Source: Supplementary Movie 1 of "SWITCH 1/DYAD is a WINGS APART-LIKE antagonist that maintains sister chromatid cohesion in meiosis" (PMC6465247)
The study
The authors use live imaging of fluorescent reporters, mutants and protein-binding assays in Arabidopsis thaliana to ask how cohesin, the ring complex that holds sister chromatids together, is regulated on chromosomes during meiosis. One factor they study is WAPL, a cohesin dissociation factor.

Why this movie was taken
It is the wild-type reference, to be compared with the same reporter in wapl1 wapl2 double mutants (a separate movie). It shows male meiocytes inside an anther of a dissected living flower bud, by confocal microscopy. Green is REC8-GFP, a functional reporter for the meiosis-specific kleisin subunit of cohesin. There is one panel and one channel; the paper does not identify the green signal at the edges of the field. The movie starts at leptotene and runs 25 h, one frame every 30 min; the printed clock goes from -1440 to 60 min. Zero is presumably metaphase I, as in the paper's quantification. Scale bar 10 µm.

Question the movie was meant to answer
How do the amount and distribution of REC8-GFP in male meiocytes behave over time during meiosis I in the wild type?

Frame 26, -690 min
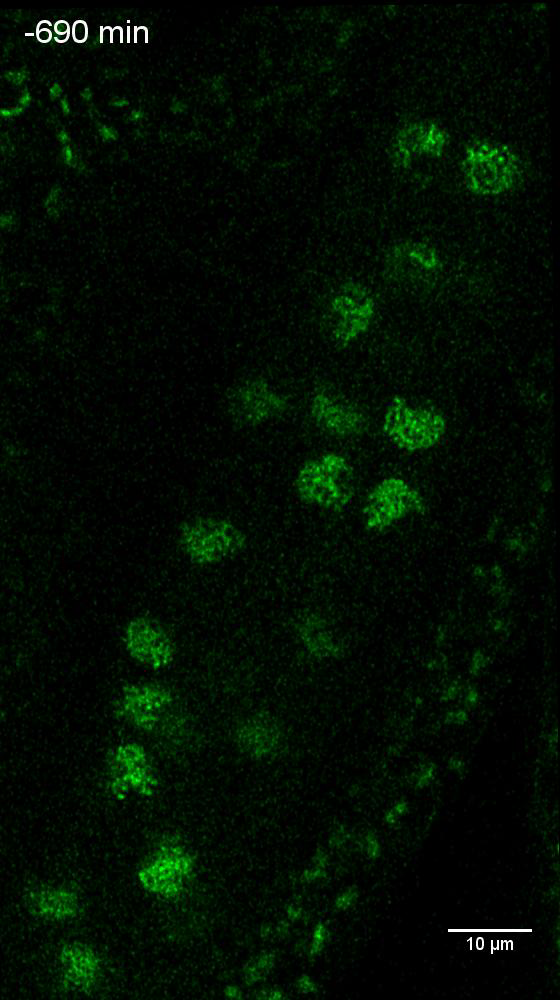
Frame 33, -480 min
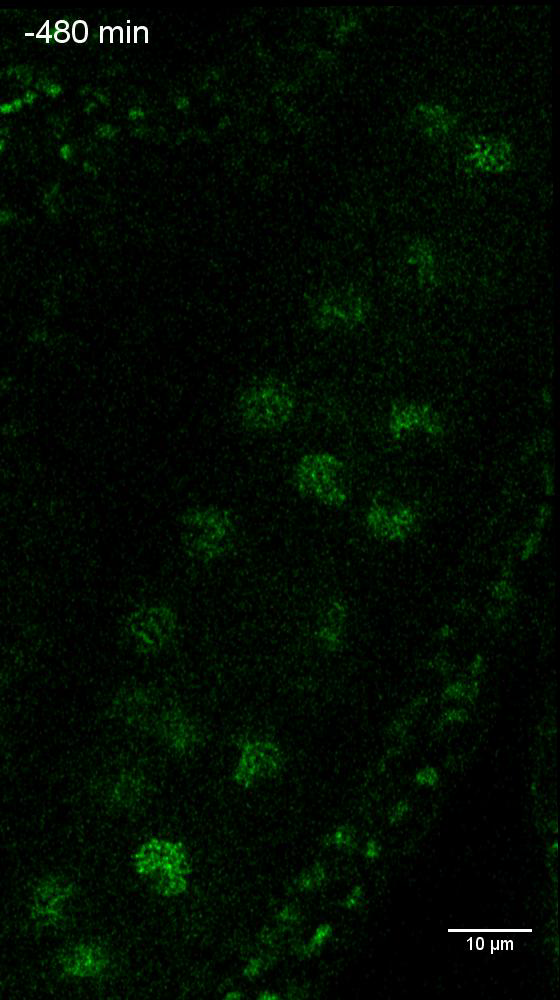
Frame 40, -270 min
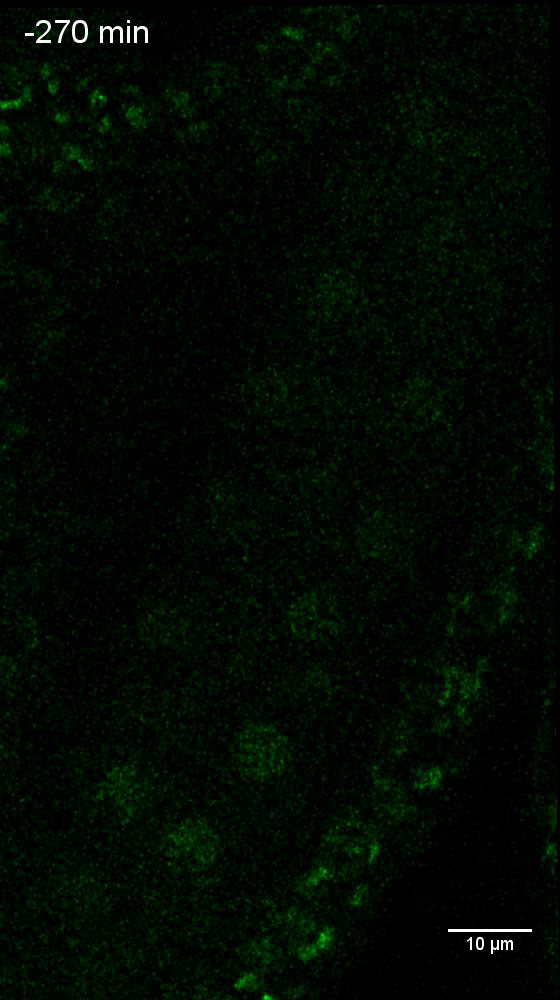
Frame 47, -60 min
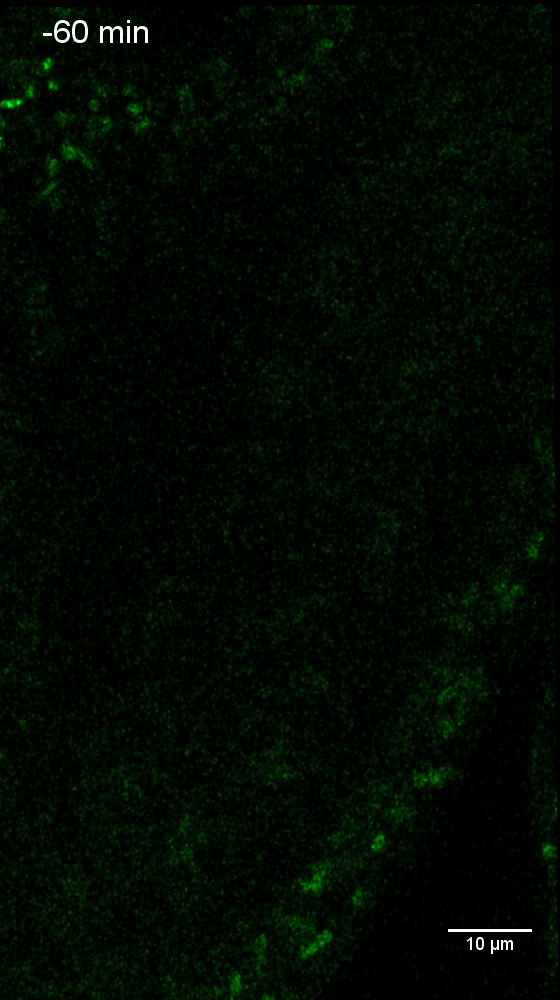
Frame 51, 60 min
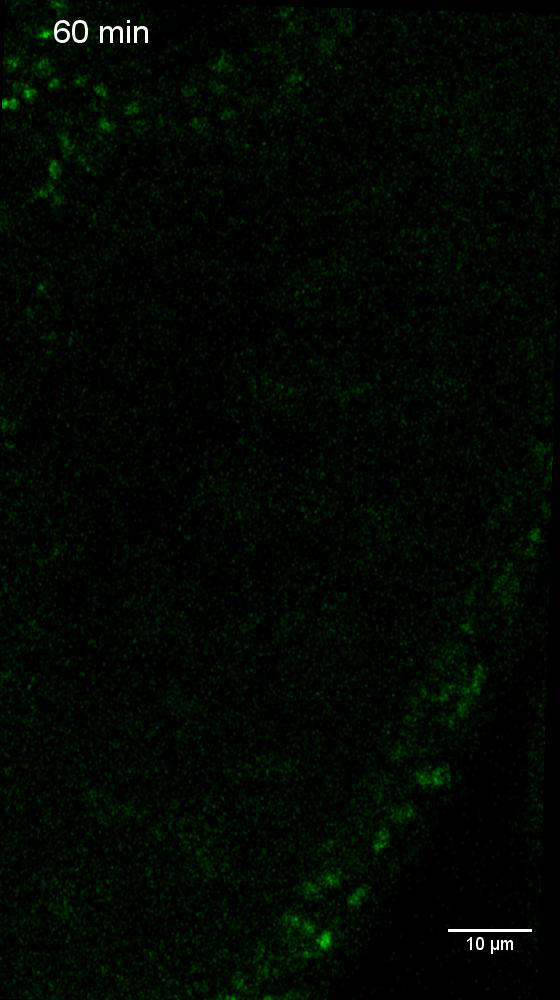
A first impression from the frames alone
REC8 signal returns briefly as broad haze and compact patches after nearly vanishing. Seen: at -90 and -60 min the nuclei are almost lost in noise. At -30 min faint zones wider than the former nuclei appear, at 0 min compact patches stand out in at least four cells, and at 60 min they are gone. Condensation could concentrate residual REC8 into the patches. It does not explain the wider haze, because a nuclear pool spreading after envelope breakdown should get dimmer. Inference: residual REC8 may be confined to an organelle-free spindle zone, chromosomes and spindle may move into the section together, REC8 may be freshly made or imported, or the haze may be weak autofluorescence.

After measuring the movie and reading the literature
Leftover cohesin gathers on chromosomes at metaphase
Around the first meiotic metaphase, in two wild-type Arabidopsis anthers, the last glow of a cohesin reporter seems to come back, but total light in the imaged plane shows no sustained rise: it becomes more uneven, with compact spots on condensed chromosomes in some cells and a wide faint zone against a darker surround in most.

First, what cannot be tested: no line without REC8-GFP, no spindle, membrane or organelle marker, and no z-stack exists for this experiment. Whether the haze is REC8, and why it forms, stays open.

In wild-type Arabidopsis meiocytes most REC8 leaves the chromosomes during prophase, and by -60 min the nuclei in Movie 1 are barely visible. The reader saw haze at -30 min and patches at 0 min. Both are there, and the second wild-type film, Movie 5, shows them at the same clock times. Movie 6 does so by eye. That is 2 of 5 other movies.

At positions taken from earlier nuclei, ring-to-surround contrast rises from -60 to 0 min in 15 of 19 cells in Movie 1 and 11 of 13 in Movie 5, then drops. These are two anthers, not 32 independent samples. The ring gains about 17% and the surround loses nearly 30%. Locule light falls 12% in Movie 1 and ends level in Movie 5 after a brief +7%. This speaks for rearrangement, not fresh REC8, within one optical plane.

Several results went the other way. The second Movie 1 step alone is not significant (10 of 19). An earlier step fell significantly. At centres picked in the event frame, the Movie 1 ring falls at 0 min and only the surround's darkening keeps contrast up. Two of 7 zones were no wider than nuclei. Ring profiles in Movie 2 showed no clear halo step. The drift test included the scale bar.

Patches exceed the stricter cut-off in 4 of 19 and 5 of 13 cells. They are ordinary: Fig. 1a shows residual REC8 on metaphase I bivalents, Fig. 1c and 8b plot a small uncommented step, and PMC6559805, with the same reporter, describes faint diffuse signal, then dots, then loss at anaphase I.

The haze was not found described in the passages read. My inference is mixing of diffuse pools at envelope breakdown, with organelle exclusion the likeliest cause at about even odds, because inert GFP tetramers behave so in C. elegans oocytes (PMC11222656). Movie 3 (swi1, 10-min frames) shows discs becoming patches in wide, dimmer haze, but that haze is nearly cell-wide, which does not support a confined zone.

What may be new is only the wide zone with a darker surround in two wild-type anthers. A no-reporter control and inert GFP with tubulin, in frequent z-stacks, would decide.

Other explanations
The first rival concerns identity and can be true together with any mechanism.
1. The haze is autofluorescence or another green species, not REC8: about 25%. Untestable here; no line without the reporter was filmed. Unlikely for the patches.
2. REC8 bound or retained in a spindle matrix: about 15%. Fits the same pixels as exclusion; not tested.
3. Cells or spindles moving in z: about 10% as main cause of the haze, higher for which cells show a patch. For: single section, weak drift test, few cells with patches. Against: many cells change at the same clock time in both anthers.
4. New synthesis or import of REC8: about 5%. Against: locule light falls 12% in Movie 1 and is unchanged over 57 to 59 in Movie 5. For: the +0.3 blip at frame 58 of Movie 5.
5. Display scaling or bleaching: under 2%. Ring rises and surround falls while the tissue background is steady.

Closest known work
Nearest: PMC6559805 (opened, passages; its figures and videos were not viewed, and its Video 2 shows envelope breakdown with this reporter, so the haze may be visible there). Same: faint diffuse REC8, then small dots on condensed chromosomes, then near disappearance. Left as new: only the wider haze with a darker surround.
PMC11222656 (opened, passages): in C. elegans oocytes soluble tubulin reaches 1.2-fold over cytoplasm in the nuclear volume at envelope breakdown, tetrameric GFP concentrates too, and organelle volume would suffice to explain it. Same form; differs in organism, probe and markers.
PMC6527396 (opened, passages): plant envelope review; a nuclear pore basket protein relocates to the spindle. No cohesin haze in the passages read.
PMC6465247 (source, opened): patches and a small plotted step, no haze.
Other hits were seen only as titles and abstract openings.

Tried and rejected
Difference-of-Gaussians zone count: 18-24 peaks in every Movie 1 frame and 11-14 in Movie 5, so no discrimination. Centres picked in the event frame: biased to bright cores, so earlier nuclei were used instead; their falling Movie 1 ring at 0 min is reported as evidence against. Core intensity at old centres: no rise in Movie 1. Movie 2 ring profiles in 3 cells: no clear halo step above out-of-focus light. Movie 3 disc totals: fluctuate between frames before breakdown (about 15-25), so no conservation claim. Drift registration included the fixed scale bar, so it is weak.

